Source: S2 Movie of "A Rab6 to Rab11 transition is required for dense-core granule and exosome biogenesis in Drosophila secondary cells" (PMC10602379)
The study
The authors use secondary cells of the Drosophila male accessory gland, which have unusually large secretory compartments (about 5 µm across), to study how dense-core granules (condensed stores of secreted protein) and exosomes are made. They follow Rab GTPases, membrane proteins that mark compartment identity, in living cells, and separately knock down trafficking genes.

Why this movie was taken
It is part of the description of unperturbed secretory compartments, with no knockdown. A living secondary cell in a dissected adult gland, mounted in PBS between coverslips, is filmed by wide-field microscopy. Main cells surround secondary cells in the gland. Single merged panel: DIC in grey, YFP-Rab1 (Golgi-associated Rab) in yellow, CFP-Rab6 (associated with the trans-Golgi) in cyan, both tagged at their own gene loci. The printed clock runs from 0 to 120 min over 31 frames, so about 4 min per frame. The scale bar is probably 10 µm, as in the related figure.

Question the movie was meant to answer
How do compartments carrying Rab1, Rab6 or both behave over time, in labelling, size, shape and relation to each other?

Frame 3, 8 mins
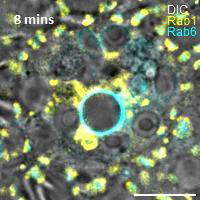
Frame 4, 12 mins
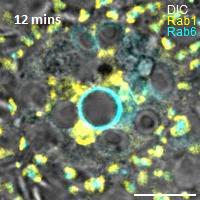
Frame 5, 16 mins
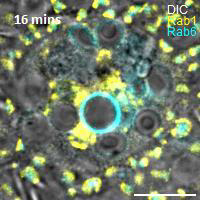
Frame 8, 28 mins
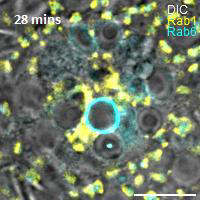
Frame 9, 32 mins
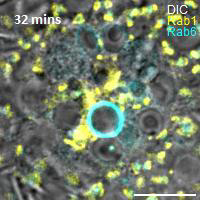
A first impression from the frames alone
The central compartment contracts markedly after losing Rab1, without forming a core. Seen: after rounding at 8 min, the width falls from about 6.7 to about 5 µm by 28 min and then changes slowly, while the rim stays crisp and circular. Rab1 overlap falls just before and during this phase. Inference: if it stays near-spherical, both membrane and fluid must be exported, perhaps by Rab6 carriers, as a concentrating step that precedes visible condensation. The merged compartment, which keeps Rab1 on its flanks, does not contract over a similar time, so the contraction may be linked to Rab1 departure. Drift off the equator is the main alternative.

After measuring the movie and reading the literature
Newly matured secretory compartment shrinks before making its core
In one living fly gland cell, a large secretory compartment that has just swapped one surface marker for another narrows by about a quarter in 20 minutes before any dense core is seen, a contraction the source paper already describes.

Secondary cells build very large secretory compartments at the Golgi. The question is whether the central Rab6 compartment in this movie shrinks after losing Rab1 and before it makes a core. The decisive test, volume from a Z-stack, cannot be run: the published movies are single planes.

In section it does shrink. Its fitted diameter is 6.67 um at 8 min, 5.05 um at 28 min and 4.83 um at 40 min, then falls more slowly to about 3.9 um at 76 min. The outline stays nearly circular and no core is seen in this window. Bright Rab1 overlap drops at about 8-12 min, but looser Rab1 measures fall little, so the relative timing is weak.

The main worry is axial drift. I simulated a shell cut off its equator: to mimic this fall, the rim should broaden by about 40-100% and dim. The observed rim keeps its width and brightens, though brightness comes from a clipped merge. S1 appears to be a second plane of the same cell. A blurred shadow there fades by about 40 min, which fits either shrinkage or retreat, and a wedge enters from about 56 min, so the later decline partly reflects movement or deformation.

Of six compartments followed in three recordings, four shrink: this one, a small S1 compartment (3.43 to 1.73 um in 40 min), the S3 compartment (6.81 to 3.90 um in 84 min) and, weakly, the one in S4. Two do not: the merged compartment and the S1 oval. Rab1 is imaged in only one cell, so the link to Rab1 rests on two compartments in that cell.

The causal idea is untested. The reader's contrast with the merged compartment is weak: S3 Fig's legend says that it too loses Rab1, yet it holds its size to 120 min. The Rab1-poor S1 oval holds as well. Rab1 absence alone is therefore not sufficient on this time scale. Export by Rab6 carriers and luminal concentration were not measured.

The paper already reports the event. Its text says that the compartment 'contracts in volume again, after which it can form a DCG'; Fig 2 shows the sequence, and Fig 9 lists it as step 3, before Rab11 recruitment. Membrane removal is a recognised explanation for granule shrinkage in other cells. What is left as new is a rate and a two-phase shape from one compartment. I score it as real, in the source paper, and of low further interest.

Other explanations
1) Axial drift off the equator: about 7% as main cause at 8-28 min, larger after 50 min. For: a blurred shadow, probably this compartment, fades in S1 between about 16 and 40 min, which fits retreat in z as well as shrinkage. Against: rim width and peak go the wrong way. With the smallest assumed axial blur the peak test is nearly uninformative and only the width test remains. 2) Rounding after fusion or flattening: frames 1-2 are irregular and round up by 8 min; explains rounding, not the later fall; about 5%. 3) PBS osmotic effect or phototoxicity: 2 of 6 compartments keep their size, against a cell-wide effect, but they were measured later than 8-28 min, so a contribution is not excluded. 4) Bleaching or thresholding: unlikely, as the fit uses peak position and the rim brightens. 5) Rab1 departure as trigger: untested. Bright Rab1 overlap drops at about 8-12 min with contraction onset, but order is not resolved at 4 min sampling, n = 1, and the looser Rab1 measures fall little. The merged compartment does not contract, but S3 Fig's legend says it loses all Rab1 labelling by the last panel, about 96-100 min of the movie by eye-matching, and it still holds 5.1-5.2 um to 120 min. The S1 oval, Rab1-poor by eye, also holds. Rab1 absence alone is thus not sufficient on this time scale.

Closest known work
PMC10602379 (opened): same cells and same order (Rab1 loss, maximal sphere, contraction, then core); left as new only a rate and two-phase shape for one compartment. PMC3743005 (opened): review; granule size reduction during maturation may be explained by membrane removal in AP-1/clathrin vesicles, in other cells. PMC12361456 (opened): same lab, core assembly after the Rab6-Rab11 transition; no contraction passage among those returned. PMC6492190 (opened): Rab6 compartments in secondary cells; no contraction passage among those returned.

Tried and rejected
A cored neighbour as a size control failed: the fit jumped between two DIC rings, 3.0 and 4.1 um, so there is no unchanging in-frame size control for 8-28 min. Automatic fits of the small S1 compartment locked onto neighbours and were replaced by hand-seeded fits. S3 fits after about 170 min and S4 fits remain unreliable. Direct correlation of S1 and S2 images was weak; the stage-shift test settled it. Integrated Rab6 on the rim was not used, because the merge is clipped.

